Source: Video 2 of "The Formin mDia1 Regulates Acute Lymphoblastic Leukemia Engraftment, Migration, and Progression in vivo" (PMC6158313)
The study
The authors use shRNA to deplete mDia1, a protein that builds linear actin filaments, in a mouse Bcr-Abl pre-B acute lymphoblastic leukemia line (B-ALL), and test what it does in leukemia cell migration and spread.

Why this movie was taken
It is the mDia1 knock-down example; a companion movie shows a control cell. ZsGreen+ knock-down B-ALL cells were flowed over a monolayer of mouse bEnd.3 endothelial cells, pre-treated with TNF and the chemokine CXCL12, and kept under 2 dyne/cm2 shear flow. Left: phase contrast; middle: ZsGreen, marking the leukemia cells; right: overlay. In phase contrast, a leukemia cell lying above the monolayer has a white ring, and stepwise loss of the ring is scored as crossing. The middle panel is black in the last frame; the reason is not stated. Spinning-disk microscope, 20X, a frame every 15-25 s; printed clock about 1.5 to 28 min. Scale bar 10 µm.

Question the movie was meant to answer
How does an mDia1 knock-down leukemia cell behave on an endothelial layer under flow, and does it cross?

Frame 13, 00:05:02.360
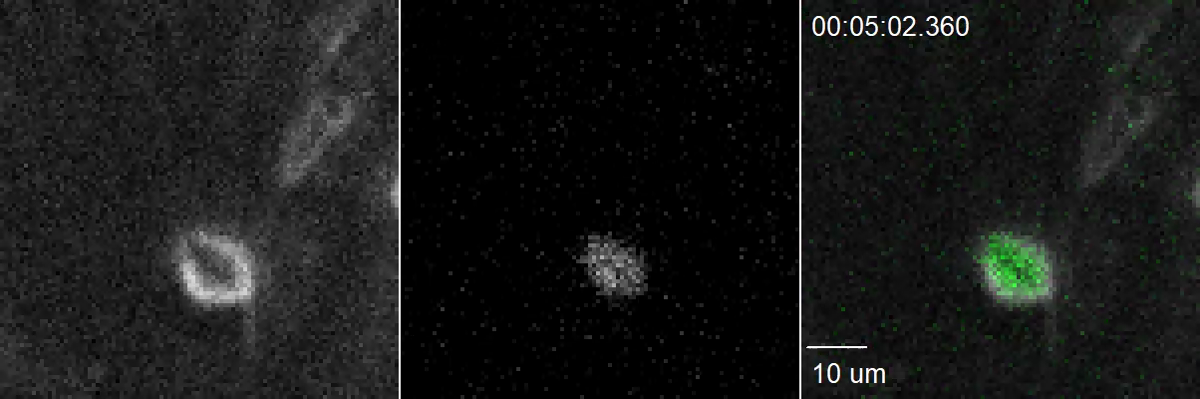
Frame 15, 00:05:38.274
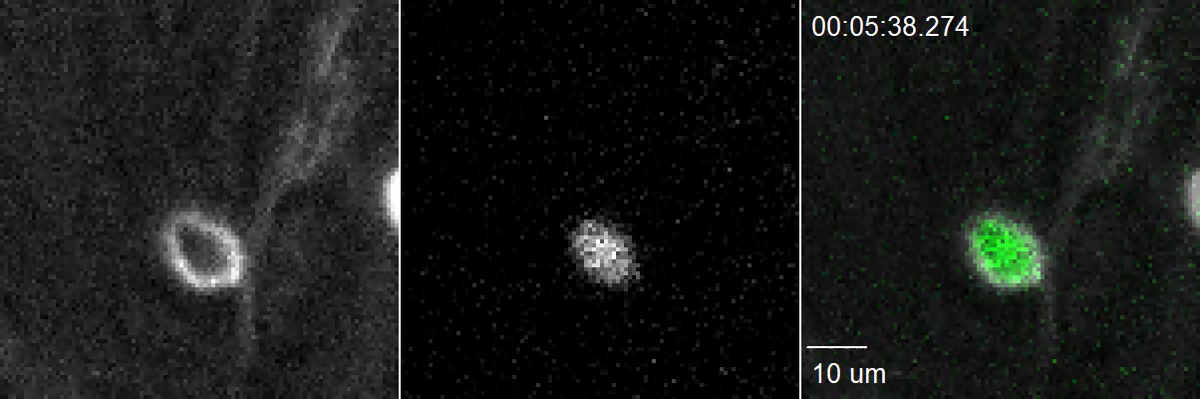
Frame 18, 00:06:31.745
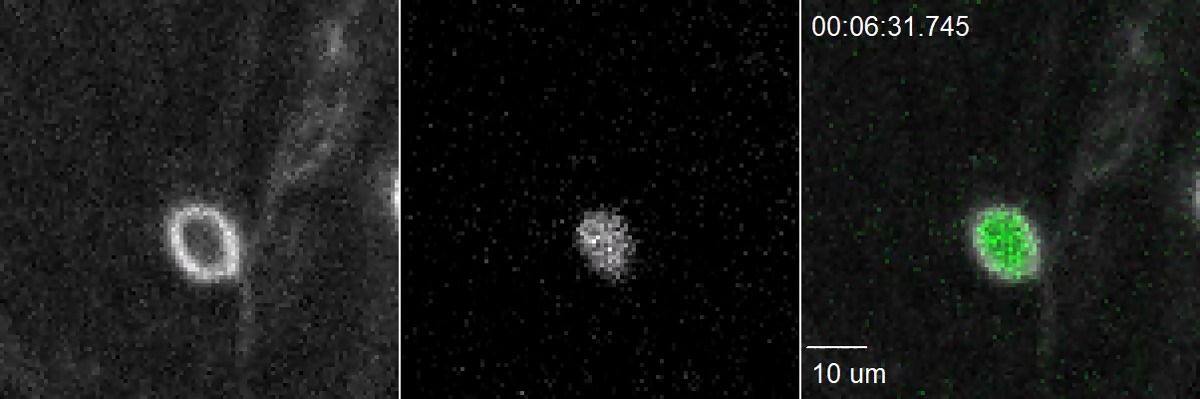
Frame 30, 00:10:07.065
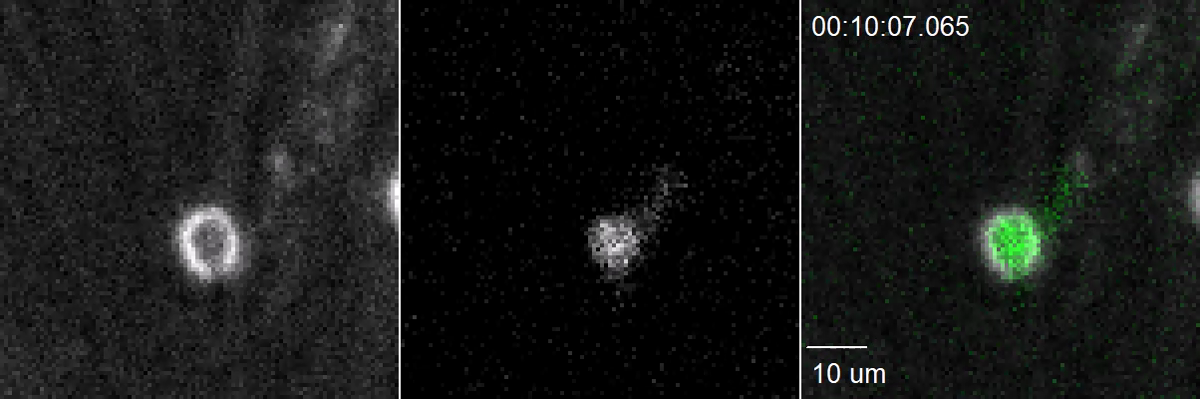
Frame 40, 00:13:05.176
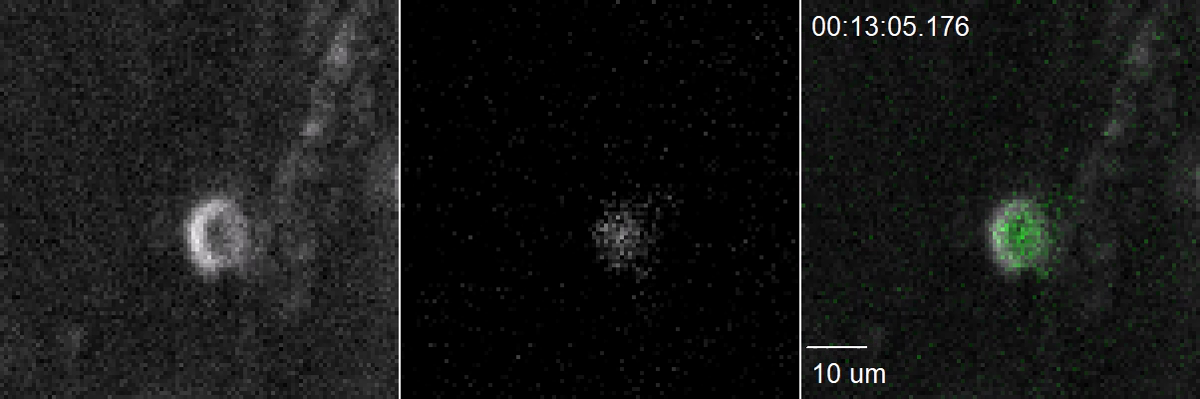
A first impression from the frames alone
The cell makes a process about as long as its body, holds it for about a minute, and withdraws it without moving its body. Seen: a faint, rimless ZsGreen process reaches roughly 12 µm by 8:54, persists to about 9:50 and is mostly gone by 11:00, while the ringed body moves only about 1 µm. Reported in the background and notes: the control cell's body soon follows its lobe. Inference: protrusion and body translocation are uncoupled here. Branched actin could extend the front while linear actin, rear contraction, front adhesion or nuclear passage limits the pull. This points to a step after protrusion as the one that fails, a sharper hypothesis than 'does not cross'. One cell cannot assign it to mDia1 loss.

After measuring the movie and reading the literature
Stuck leukemia cell extends, then shortens a process
In one filmed leukemia cell depleted of the actin-building protein mDia1, a thin arm about as long as the cell grew out and its outer half was pulled back within a few minutes while the body stayed put, an attempted and failed crossing that the source paper's own figure already shows.

The tests that would decide this claim cannot be run here: there is no z-stack, no nuclear or myosin marker, and only one knock-down and one control cell were filmed. What follows describes 1 of 1 knock-down cell.

To leave a vessel, a leukemia cell pushes a process beneath the endothelium and then squeezes its body after it. The reader proposed that this mDia1-depleted cell does the first step and then takes the process back without moving.

The process is real. It grows from the cell's upper right from about 7:45, reaches about 17 µm from the cell centre (about 11 µm beyond the ring) at 8:55-9:49, and its outer part is gone by about 10:42. Boxes on the distal arm read 21-25 grey levels in frames 27-28, against a maximum below 6 in empty boxes. The body shifts about 1.1 µm over frames 22-36 without stage drift up to frame 34.

Several measurements go against the full wording. A wider lobe stays at the same side until about 16-18 min. The share of fluorescence outside the ring does not fall when the arm shortens, so the arm may partly have been reshaped into that lobe. Later the body creeps about 2.6 µm, up and right, and the ring on the right dims, then partly recovers. Total ring area stays nearly flat, so I do not claim real progress in crossing.

In the single control, the same measurement sees a process in frame 11, over half the fluorescence outside the ring by frame 14 and the ring nearly gone by frame 17. That cell was chosen because it crosses. About three quarters of adhered control cells also fail to complete in Fig 2I, so withdrawal may be ordinary.

The source paper has it. Fig 2B shows this cell: the long process with an arrow at 9:13, a short lobe at 14:51, no upper-right process at 21:24, captioned as attempting and failing. The authors report equal time to initiate but fewer completions, so failure after initiation is already their population result. The same kind of failure is published in this assay for myosin-IIA and FMNL1, where the nucleus does not pass.

What is left as new is only numbers for one cell: length, lifetime and body shift. Position under the endothelium is inferred; branched actin, adhesion, contraction, nuclear passage and any role of mDia1 are untested. Attempt-by-attempt lifetimes in many control, knock-down and rescued cells would be needed.

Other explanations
(1) Ordinary probing unrelated to mDia1. Not excluded: about 75% of adhered control cells do not complete in Fig 2I, and only 1 control cell (chosen because it crosses) is filmed. Probability about 0.5; compatible with the best explanation. (2) Process belongs to another ZsGreen+ cell. Against: growth from the body, continuous profile. For: the ringed object at the right edge has weak green excess (3.1-4.5 against background 1.4-1.9, frames 16-30), so a labelled neighbour cannot be ruled out; it is about 30 µm away and no bridge is seen. About 0.05. (3) Focus or brightness artefact. Brightness dips about every fourth frame and fluorescence fades, but distal boxes return to background by frames 31-34 while the body remains bright. About 0.03. (4) Luminal process above the monolayer. No phase edge is resolved, but it is thin and faint and flow direction is not stated. About 0.1. (5) Reshaping of the arm into a wider lobe, not withdrawal: supported by the stable out-of-ring fraction; about 0.35, a variant of the best explanation.

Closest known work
Nearest: PMC6158313 (opened), same cell and same process in Fig 2B; adds to it only the numbers for length, lifetime and body shift. Next: PMC3777879 (opened, passages), myosin-IIA KO T cells on bEnd.3 under flow insert projections under the endothelium while body and ring stay above, and the nucleus does not pass; different gene and cell, and long or multiple protrusions are stressed, not withdrawal. PMC7308091 (opened, passages): FMNL1 KO T cells attempt normally but fail to complete, nuclei stay above; same assay, different formin. PMC11486666 (opened, passages): mDia1 supports 3D T-cell motility with myosin-II, FMNL1 deforms the nucleus; no endothelial withdrawal in passages read. PMC6051341 (abstract only): monocyte pseudopods in TEM.

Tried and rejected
First scripts failed and were rerun (then 18, 19). Connected-region tip length is confused by the second mass after frame 69. Later drift: global phase correlation unreliable after frame 44; local template matching gave at most about 5 px (0.8 µm) for the endothelial streak, but the debris spot ran to the 14-px search limit, so the 2.6 µm later creep is less certain than the shift in the claimed window. Raw fluorescence loss (total 519 to 105) not used, as focus, saturation and bleaching cannot be separated. Out-of-ring fraction was tried as a withdrawal test and did not support it in the KD cell, though the same measure detects the control crossing. Control frames 7-8 and 13 contaminated by passing cells. Eight literature searches gave no closer paper in titles and abstracts.

